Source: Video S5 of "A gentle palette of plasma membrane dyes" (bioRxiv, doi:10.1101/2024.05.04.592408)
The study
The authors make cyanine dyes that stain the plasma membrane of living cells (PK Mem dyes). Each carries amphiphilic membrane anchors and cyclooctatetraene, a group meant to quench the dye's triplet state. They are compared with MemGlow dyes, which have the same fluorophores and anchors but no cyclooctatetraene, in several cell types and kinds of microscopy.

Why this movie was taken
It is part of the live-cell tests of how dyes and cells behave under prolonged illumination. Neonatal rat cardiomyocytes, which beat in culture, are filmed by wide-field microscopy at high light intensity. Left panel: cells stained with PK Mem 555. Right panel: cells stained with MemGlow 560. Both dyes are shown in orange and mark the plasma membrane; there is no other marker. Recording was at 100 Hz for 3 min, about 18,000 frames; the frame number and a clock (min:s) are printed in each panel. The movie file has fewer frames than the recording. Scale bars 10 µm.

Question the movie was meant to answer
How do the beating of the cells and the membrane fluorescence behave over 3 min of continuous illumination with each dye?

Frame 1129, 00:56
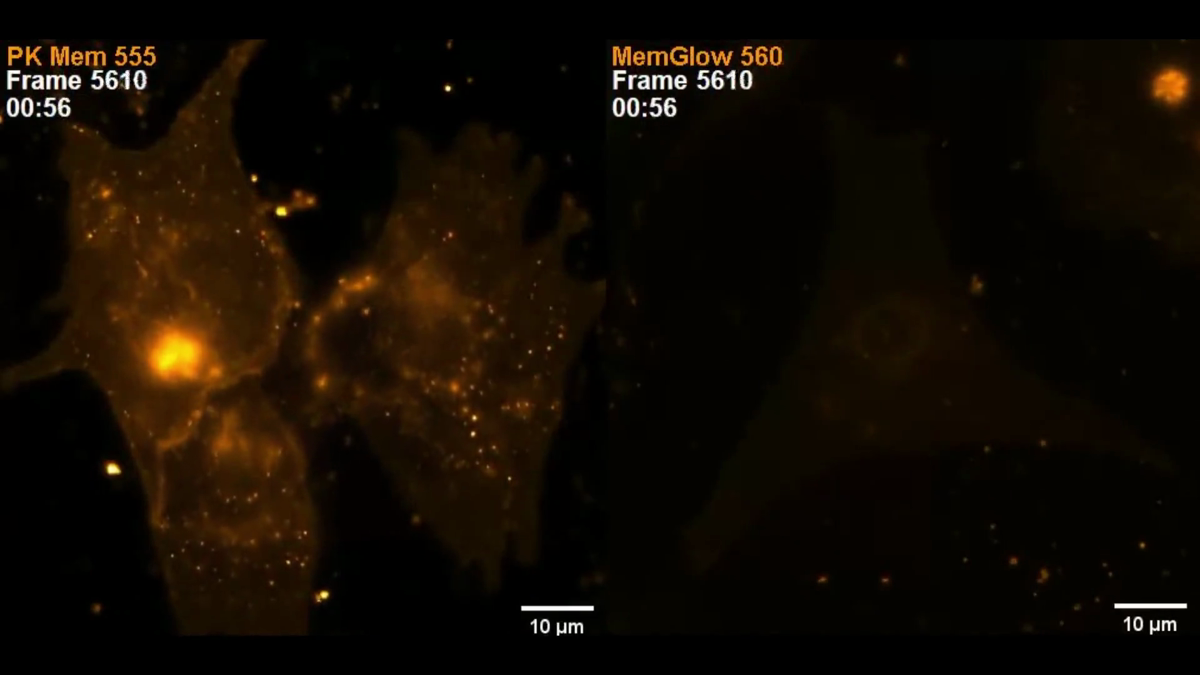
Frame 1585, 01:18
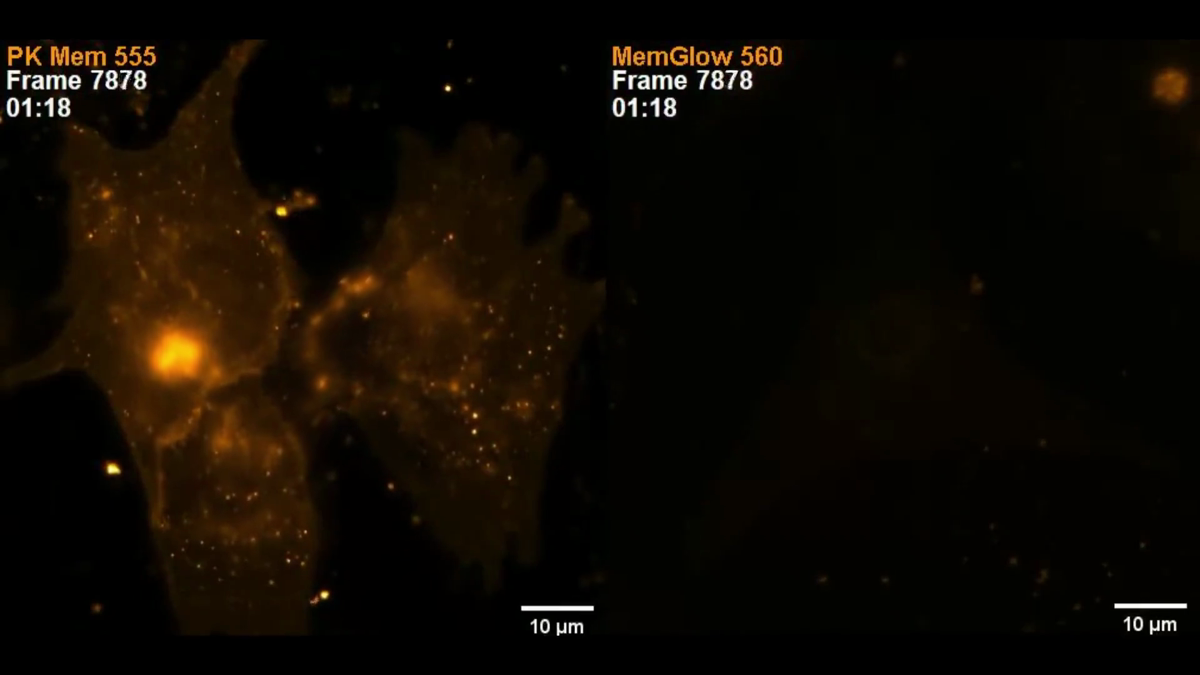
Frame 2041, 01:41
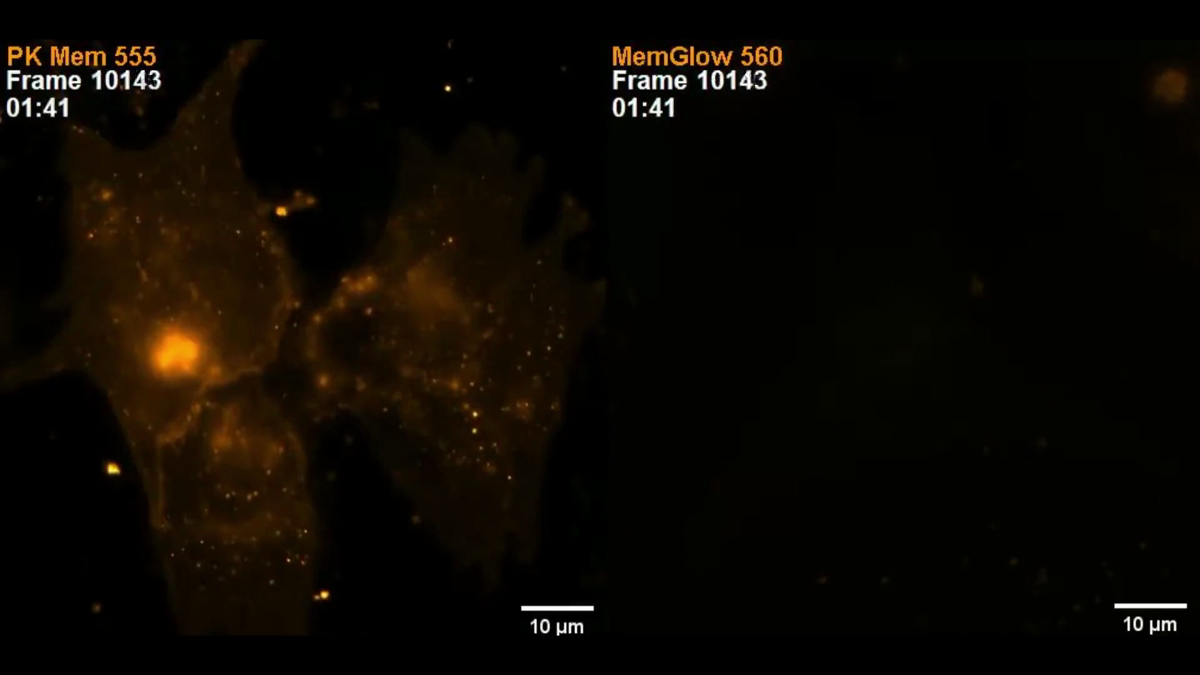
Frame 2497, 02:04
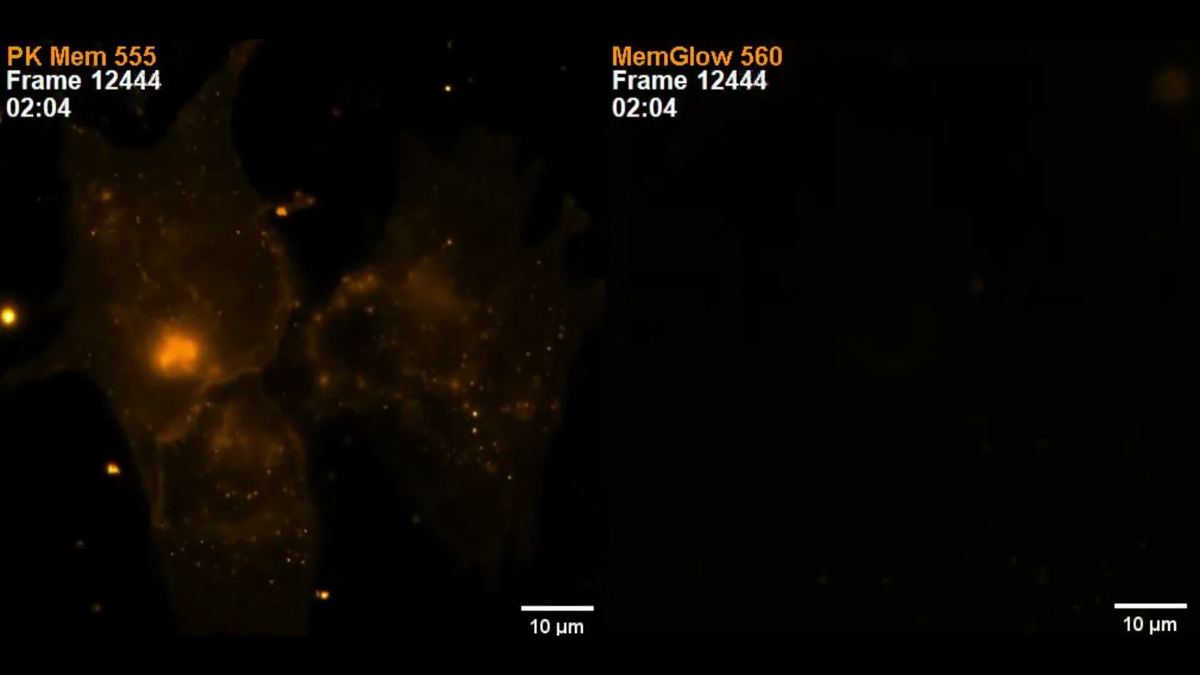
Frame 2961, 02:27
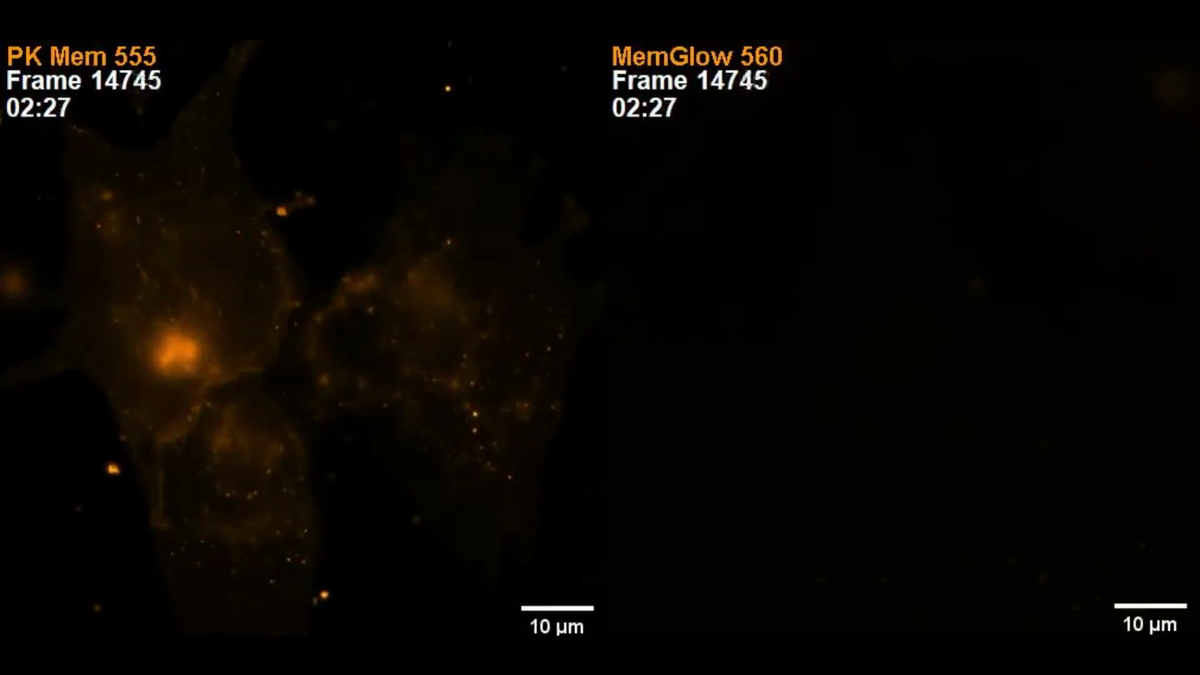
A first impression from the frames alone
Resting length shortens before the beat weakens, and the shortening stays after arrest. Seen: puncta in the right-hand cell begin to draw together from about 00:40 while swings are still over a micron. Swings shrink from about 00:55, and after the stop the interior stays about 1 µm shorter over 25 µm, with outer edges fixed and no blebs. Established: incomplete calcium removal or falling ATP raises resting tension in heart cells. Inference: relaxation (SERCA, exchanger or ATP supply) fails before contraction does, and ends in a mild contracture hidden by strong adhesions. Focus drift, adhesion remodelling or slow cell movement could give part of the creep.

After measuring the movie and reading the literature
Heart cells stay shortened as beating fades
In one field of three dye-stained rat heart cells under strong light, the cell interiors drew inwards as beating faded and stayed so after it stopped; in the best-measured cell the interior ended about 4% shorter.

What cannot be settled comes first. No calcium, force, inhibitor, unstained or dim-light test exists here, so neither cause nor mechanism is shown. Only every seventh file frame was available, so relaxed and contracted positions are percentiles, not single beats. All data are from one field.

What is seen: in 3 of 3 PK Mem 555 cells the interior shifts inwards as beating fades and does not return. Debris on the coverslip and most margins stay fixed. In the right-hand cell, the best measured, opposed puncta approach each other. The interior had not shortened at 25-31 s, was 0.6% shorter at 40-46 s, 1.5% at 52-58 s and 4.4% by 120-130 s. That is about 1 µm over 25 µm, as the first reader estimated.

The claimed order, rest shift before weakening, is clear in 1 of 3 cells. In the right cell's pooled interior the relaxed position starts to move near 37 s, while swing falls for good after about 65-70 s. The upper-left cell agrees, but its swings are tiny. The lower-left cell disagrees: its beats weaken from about 20 s, together with the shift. Even in the right cell, one patch beside the nucleus loses swing first and shows its relaxed end rising only after 80 s; the neighbouring patch shows the rise from 60-70 s. So relaxation fails late in the decline there, but it is not the whole reason for it. The last large beat is at about 92 s; the authors give 106 s.

A mild contracture limited by adhesion is the best reading, at about 60%. In the lower right interior the beat axis matches the lasting shift, but across whole cells the match is weak or absent, the shift exceeds beat range in places, and it creeps on after arrest. Cytoskeletal tightening on top of a failing twitch would look similar. SERCA, exchanger or ATP failure is inference only.

The one MemGlow cell does not provide a contrast. At about 40 s both dyes show about 0.6% shortening, and later its tracking is uninformative.

The paper reports when beating stopped and shows stills in Fig. 4E, but says nothing of resting length. Contracture after dye-generated ROS is already known in heart cells (PMC12325465). What is left as new is a time course in three cells. Its practical use is modest: in the right-hand cell, 'time to last beat' misses a change that began about 55 s earlier.

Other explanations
1. Non-sarcomeric actomyosin tension or cytoskeletal creep on top of an independently weakening twitch (about 28%). For: shift exceeds beat range in places; whole-cell beat and shift patterns differ; creep continues after arrest and becomes contractile in x too. Against: beat axis and shift agree in the lower right interior. Not excluded.

2. Slow cell movement, partial loss of adhesion, or pulling by a neighbour (about 8%). For: upper right margin moved 0.3 µm; the lower-left cell's lower end is out of view; left cells touch. Against: three other margin patches moved 0.05 µm or less; opposed motion inside the right cell.

3. Focus or stage drift, magnification change, tracking error (about 2%). Against: debris fixed; opposite directions within one cell; patch and punctum tracks agree.

4. Faster beating with too little time to relax (about 2% as whole cause). Rhythm is aliased at this sampling, so rate is untested. Against: shortening remains after beats stop.

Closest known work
Nearest opened: PMC12325465 (passages), a review of cardiomyocyte hypercontracture. It describes isolated cardiomyocytes in which the dye TMRM provokes mitochondrial ROS, followed by pore opening and rigor contracture. Same: dye-driven ROS ending in contracture. Differs: mitochondrial dye; no beat-by-beat rest position in the passages read. Left as new: only the time course of the resting shift relative to beating in three cells with a membrane dye.

PMC3521760 (passages): H2O2 raises diastolic calcium in rabbit myocytes, and a lower dose was used to minimise contracture. No light or membrane dye.

PMC5378799 (passages): review; Rose Bengal plus light alters sodium and calcium channel inactivation in frog atrial cells. No contraction data in the passages read.

PMC2324012 (passages): femtosecond laser raises calcium and contracts osteoblasts; supports the non-sarcomeric rival.

PMC9332902 (passages): notes organic dyes can be phototoxic to iPSC heart cells; nothing on resting length in the passages read.

Ten searches of open titles and abstracts found no closer paper; older photosensitiser work on heart cells could be missed.

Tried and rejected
- Stage and focus drift as cause: rejected with debris and margins.
- Brightness step at 67-70 s as cause: no matching displacement step.
- Beat mode without detrending: contaminated by outliers and drift; replaced by the permuted test, which supports the match well only in the lower right interior.
- 'Beating is lost only through failed relaxation': rejected, because the contracted end at (285,360) retreats by 0.4 µm before its relaxed end rises.
- A dye difference in shortening: not shown at matched times.
- Beat frequency: aliased, not claimed. Intermediate frames are unavailable and the main file cannot be reopened.

